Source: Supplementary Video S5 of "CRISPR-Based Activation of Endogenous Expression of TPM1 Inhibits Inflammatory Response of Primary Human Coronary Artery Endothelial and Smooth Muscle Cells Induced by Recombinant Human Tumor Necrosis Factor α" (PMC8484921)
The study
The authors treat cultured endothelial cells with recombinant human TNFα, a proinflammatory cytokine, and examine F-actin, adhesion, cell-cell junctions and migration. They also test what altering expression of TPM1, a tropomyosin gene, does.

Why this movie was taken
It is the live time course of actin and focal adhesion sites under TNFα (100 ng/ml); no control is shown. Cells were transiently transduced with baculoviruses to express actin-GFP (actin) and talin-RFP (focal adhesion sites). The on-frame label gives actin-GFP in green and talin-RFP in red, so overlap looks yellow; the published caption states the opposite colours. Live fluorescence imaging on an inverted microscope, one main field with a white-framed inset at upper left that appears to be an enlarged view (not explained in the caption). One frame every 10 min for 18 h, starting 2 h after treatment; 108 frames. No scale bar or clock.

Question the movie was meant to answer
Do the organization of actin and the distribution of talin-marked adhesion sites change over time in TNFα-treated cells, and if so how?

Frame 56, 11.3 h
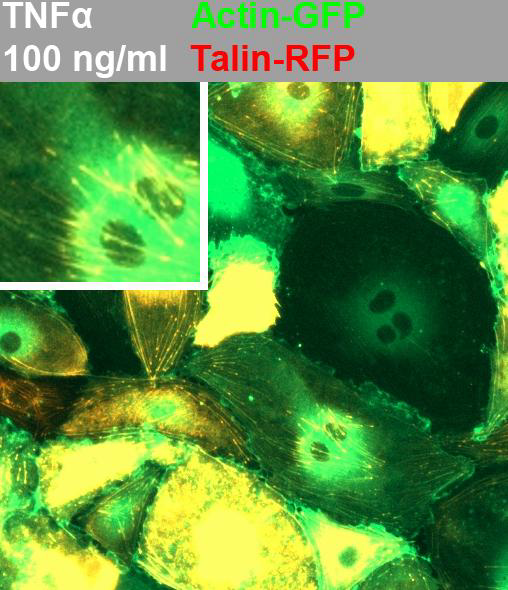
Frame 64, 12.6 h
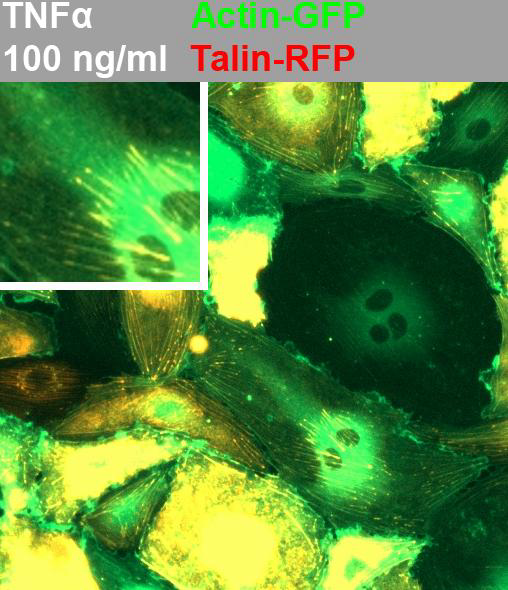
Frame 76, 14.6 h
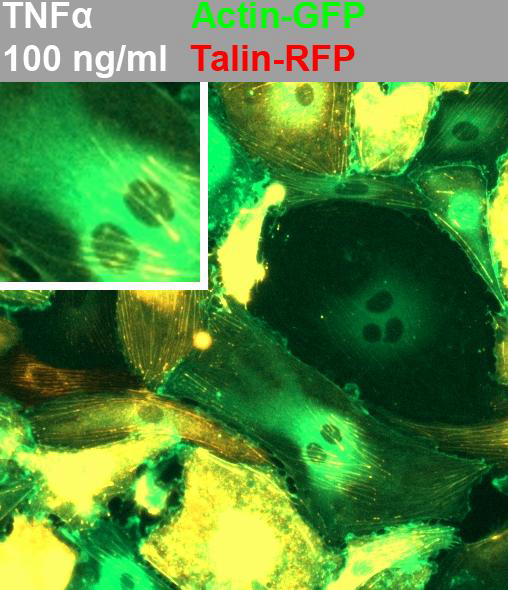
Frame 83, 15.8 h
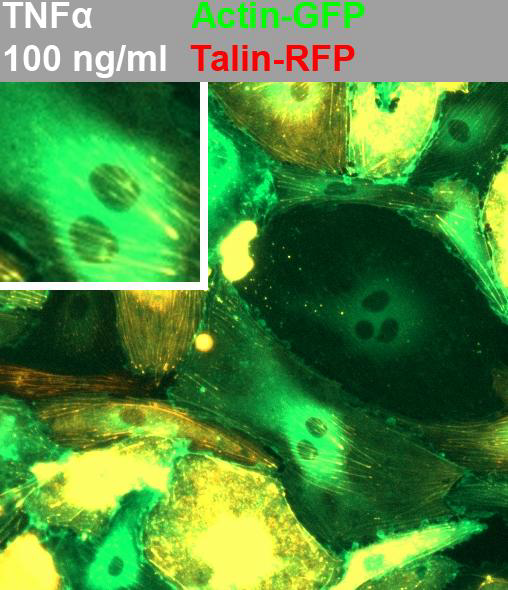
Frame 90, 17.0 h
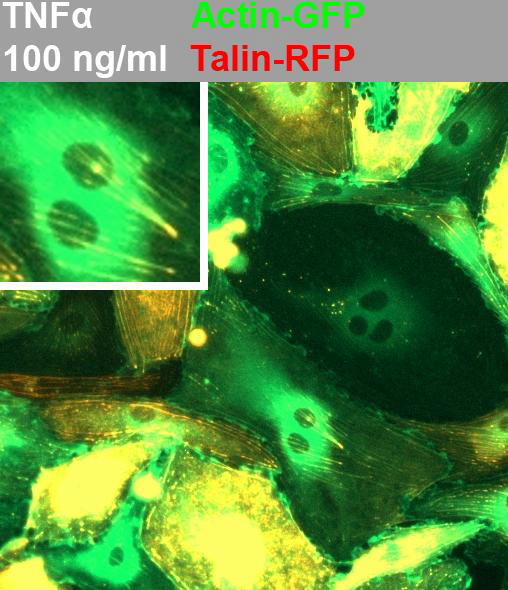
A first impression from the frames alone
One talin plaque outlives a polarity reversal, changing from an anchor near the nuclei to a rear anchor without being rebuilt. Seen: a plaque carrying both markers is followed from about 10.4 h to 20.0 h and stays almost fixed. The nuclei first glide toward and beside it, reverse at about 13.3 h, pass back, and then move away. The outer, fan end of the same bundle disappears, but the plaque persists, brightens to about 17 h and then dwindles in place. Established: many focal adhesions in migrating cells turn over in tens of minutes, so more than nine hours is long, although stable and fibrillar adhesions exist. Inference: one adhesion may be reused with a different mechanical role after the cell repolarises, so adhesion history could carry positional memory. Successive replacement of molecules or adhesions at the same spot is possible at 10 min sampling.

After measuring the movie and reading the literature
One adhesion spot outlasts a nuclear U-turn
In one inflamed artery-lining cell, a talin-rich spot is seen at nearly the same place for over nine hours while the nuclei glide up to it, turn round and leave, but its actin cable stays on the same side, and whether it is truly one unreplaced adhesion could not be tested.

First, what is missing. To show that one adhesion is reused in a new role needs faster sampling, TIRF, FRAP, traction force and untreated cells. None can be run on this movie. This is 1 plaque in 1 cell through 1 reversal.

Within those limits the observation holds. In the large binucleate cell a talin-rich plaque at the end of a thick actin bundle is found in 58 of 58 frames, 10.4 to 20.0 h. The inset is a fixed window on the main field, so the near-immobility is not made by a moving crop. The plaque creeps 3-4 main pixels after an imperfect drift correction, while the nuclei travel over 100. Shuffled linking reaches only 9-11 frames.

The nuclei draw level with the plaque at 12.6-12.9 h, turn and leave. They barely pass it, and turn slightly earlier than reported. The plaque stands out most at 16-17 h, then fades; much of the brightening is perinuclear haze clearing, since the raw value rises by only about a tenth.

The interpretation needs trimming. 'Near the nuclei' and 'rear' describe where the nuclei are. The bundle stays on the plaque's upper-left side (the automatic picker disagreed at frames 69 and 93), which gives no sign of a reversed pull; force is untested. The cell's lower-right tip retracts only after about frame 78-82. 'Without being rebuilt' is not shown: the objective was 10x/0.30, a second spot lies beside the plaque at frames 66-72, an uncorrected tracker broke at 77/78, and steps at 61/62 and 77/78 exceed the estimated drift.

It is not unique. A second plaque in the same cell holds from about frame 45-49 to 92-97, although two other long linked tracks failed inspection. In Video 6, 1 of 3 inspected spots clearly held, for about four hours. Most linked spots are short (median four frames; 10 of 382 reach three hours). TNF cannot be credited without a control.

The likeliest reading, inferred, is a mature adhesion that stays put while the nuclei shuttle to it and away. The source text and Figures 3 and 9 use this movie for asters becoming parallel stress fibres and do not report this; Figure 5 was not opened. The nearest opened paper shows stationary adhesions becoming internal as fly follicle cells pass over them, for minutes. What is left as new is one spot lasting over nine hours across one nuclear reversal.

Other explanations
(1) Successive or merging adhesions at one spot: about 20%. For: 10x optics and 10 min sampling; the second spot at frames 66-72; two steps not explained by the drift estimate; a neighbouring 66-frame linked track (main 344,464) looks like re-formation when inspected. Against: never absent in 58 frames, shape and stalk carried through, shuffled linking only 9-11 frames in the inset. (2) Not on the substrate (dorsal or nuclear-cap anchor, or talin aggregate): about 10%. For: widefield 10x, actin lies over the nuclei. Against: nearly fixed while the nuclei move about 100 px. (3) Fibrillar rather than focal adhesion: a subtype of the best explanation, about 30% of it. For: central, long-lived. Against: short, thick, at a bundle end. Not decidable without tensin or paxillin. (4) Stabilised by TNF or by talin/actin overexpression: cannot be told, no control movie. (5) Display artefact, drift or repeated frames: rejected as the source of the spot; no duplicated frames, small drift per step.

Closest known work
Nearest opened: PMC8610420, Drosophila follicle cells. Same: adhesions stay stationary on the substrate and become internal, then rearward, as the cell moves over them. Differs: mean 13 min (34 min for sliding rear adhesions), tissue migration, no reversal. PMC13322966 (opened): calls fibrillar adhesions long-lived, maturing from focal adhesions pulled by actin, and setting nuclear deformation on about 1 h timescales; no single adhesion followed through a reversal in the passages read. It cites d'Alessandro 2021 (PMC8257581, not opened) on long-lived spatial memory. PMC5988567 (opened): neural-crest adhesions near a contact disappear from 30 s after collision, the opposite outcome. PMC3136503 (opened): longevities in 200 min fibroblast movies. PMC5371867 (opened): 2 h movies. Left as new: one endothelial spot of over nine hours spanning one nuclear reversal.

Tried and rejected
Duplicate frames: none. Drift as the cause of the fixed position: per-frame steps 1.3 main px or less, but the estimate is contaminated by moving cells. Chance linking: 9-11 frames in the inset; in the dense full field shuffling reaches 21, and 26 in Video 6, so those tracks counted only after visual checks: 1 of 3 held in the main movie and 1 of 3 clearly held in Video 6. Uniqueness: rejected. Ten literature searches (five each in two rounds, nine visible as) is not claimed; the nine listed gave nothing closer.
Could not be run: TIRF or axial sectioning, FRAP, traction force, paxillin/tensin/zyxin labels, faster sampling, untreated control.

